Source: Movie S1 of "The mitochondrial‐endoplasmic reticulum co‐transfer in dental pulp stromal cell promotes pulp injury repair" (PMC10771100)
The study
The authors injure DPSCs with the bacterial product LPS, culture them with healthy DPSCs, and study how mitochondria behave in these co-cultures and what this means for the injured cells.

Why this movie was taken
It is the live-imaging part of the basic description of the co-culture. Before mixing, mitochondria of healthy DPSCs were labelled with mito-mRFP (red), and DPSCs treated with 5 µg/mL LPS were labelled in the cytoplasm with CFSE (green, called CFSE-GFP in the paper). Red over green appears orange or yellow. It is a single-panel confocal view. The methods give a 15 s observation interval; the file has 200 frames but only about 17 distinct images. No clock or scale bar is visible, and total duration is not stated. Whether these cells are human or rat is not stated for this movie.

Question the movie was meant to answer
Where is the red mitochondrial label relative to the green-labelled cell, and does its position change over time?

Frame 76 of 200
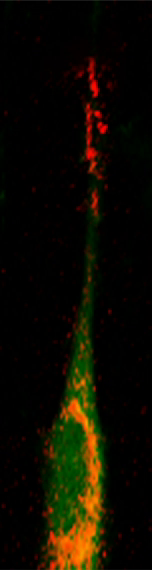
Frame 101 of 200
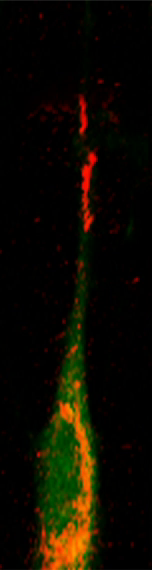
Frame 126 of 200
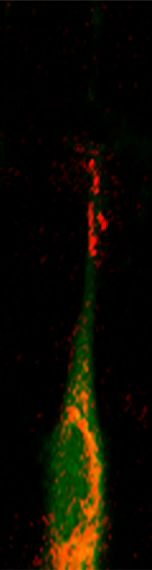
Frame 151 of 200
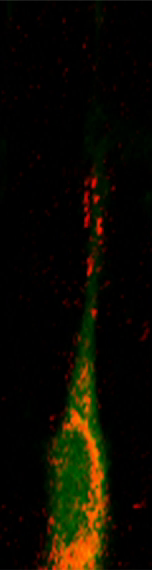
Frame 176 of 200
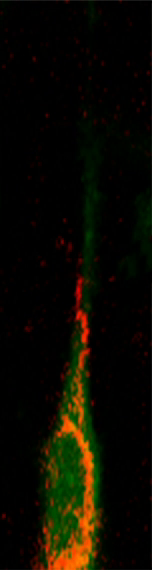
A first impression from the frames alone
Train, process-base mitochondria and cell body all shift the same way, fastest far out and slowest near the nucleus. Seen: from frame 76 to 126 the train's rear moves farther than its front, so the train compacts. Over the same period the uppermost resident mitochondria in the process base thin out and draw back toward the cell. The perinuclear arch and nuclear tip also shift slightly in the same direction, image after image. Established: motor cargoes usually move independently, with pauses and reversals, while a contracting or retracting structure carries its contents the same way, more so with distance from its anchor. Inference: one shared contraction or retrograde flow along the axis could explain train movement, compaction and slight cell recession together, without directed delivery to the injured cell. Against it, a faint CFSE thread remains behind the train, so the injured cell's process does not simply shorten, and in the last step front and rear move about equally.

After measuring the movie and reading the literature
Mitochondria travel through a process that stays put
In the one cell filmed, the red mitochondria and the cell body do move the same way, but the far part of the green process beside them hardly moves, so one contraction of the green cell does not explain the movement; transport of the mitochondria plus a slow creep of the cell body fits better, though neither cause was tested.

The cause of these movements cannot be tested here: no actin, membrane, donor-cell or microtubule label and no inhibitor exists for the live movies. What can be tested is whether everything along the axis moves as one contracting body. In this one cell, it does not appear to.

The movie holds eight different images, those of Figure 2D at 15 s steps. After removing whole-frame sideways jumps, the cell body moves down in 7 of 7 steps, 23-30 pixels in total. The rear of the mitochondrial train moves the same way in 4 of 4 measurable steps, by 37, 62, 18 and 101 pixels, and the train shortens from 146 to 95 pixels between frames 76 and 126, then stops shortening. So the direction and the early compaction that the first reader saw are real.

A shared contraction should carry the cytoplasm too, most strongly far out. The green process does not do this. Its base follows the body, its middle follows weakly, and its far thread shows no net movement while the body moves 16 pixels. All ten thread comparisons among images 4-8 lie between -4 and +6 pixels, and the thread follows the sideways jumps, so it is not frozen by compression. Artificial shifts were recovered to within one pixel. The train front also stalls in 1 of 4 steps.

Some measurements favour the reader. Red mitochondria in the process base moved up to 42 pixels, more than the 20-31 around the nucleus, although green in the same bands is nearly flat. Branch-point matches scatter, two pairs strongly, and the branch may belong to a neighbour. The reported drawing back of resident mitochondria stayed unresolved.

Movie S2 gives one more cell. Its body creeps with the train in green, but the mitochondria at the process base move 42 pixels outward while the cytoplasm there moves 15 inward, and the train still advances. Organelles and cytoplasm can therefore move independently. Movie S3 shows ER and mitochondria receding as one column and could not be scored.

The simplest reading is transport of mitochondria along a process whose far part stays in place, plus slow creeping of the cell body. Motor transport is inferred from speed, with a doubtful scale bar. The closest known result is shortening of single mitochondria in retrograde runs; bulk flow and transport are separated the same way in axons. The paper reports the migration only. Retraction of an unlabelled donor process remains open.

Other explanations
1. Shared contraction or retrograde flow along the green cell's whole axis (the reader's idea), about 10%. For: common direction (7 of 7 body steps), compaction in frames 76-126, base mitochondria moving more than perinuclear ones, S2 green body creeping with the train. Against: distal green about 0, flat green displacement in the base, front stall in 1 of 4 steps, S2 red and green opposed. A brief actin flow that leaves cytoplasm in place is not excluded.
2. Retraction of a separate donor-cell process beside the green one, carrying its mitochondria, about 18%. For: train offset from the green centre reaches -3.5 to -4.3 px in images 7-8; ER and mitochondria recede as one column in Movie S3. Against: train pieces step unequally. Cannot be tested without a donor label.
3. Stage drift or misalignment as the cause of the downward body shift, about 4%. Sideways jumps are whole-frame, but the distal thread does not share the downward shift.
4. The train is the green cell's own mitochondria in its own trailing process (red is in the body from image 1). A question of origin, compatible with the best explanation and not decidable here.

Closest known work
Nearest, PMC6013701 (passages opened): single rod-like mitochondria in Xenopus melanophores; about 80% retract in retrograde runs, rear tip about 30% faster. Same: rear faster than front, length falls. Differs: one organelle, not a multi-piece train; another cell type; microtubules labelled.
PMC5544698 (passages opened): bulk movement of docked mitochondria and microtubules in axons, with fast transport defined as crossing slower objects. Same test of transport against bulk flow. Differs: growing neurons.
PMC11142150 (passages opened): bulk flow modelled across axons and crawling cells. Differs: no train.
PMC10472516 (passages opened): BMSC mitochondria along nanotubes to CFSE-labelled odontoblast-like cells. Same labels and tissue setting; no displacement analysis seen.
PMC10598779 (passages opened): mitochondria moving in actin-labelled nanotubes of glioma cells.
Left as new: only the measurement, in one cell, that train and cell body move while the distal cytoplasm does not. No new mechanism.

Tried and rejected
Red window matching over the upper frame: train pieces change shape and matches are ambiguous. Direct image 1-to-8 green windows: mixed train contamination and intensity gradient, values 0 to +39 px; reported but not relied on. Process knot lists: too many peaks. Resident thinning: no trend. Movie S3 by band: noisy. Compression freezing of faint green: rejected, because it follows the sideways jumps. Drift alone: rejected by the distal thread. My earlier statement that S2 simply opposes the finding was too strong: S2 green creeps with the train, only the red opposes it.

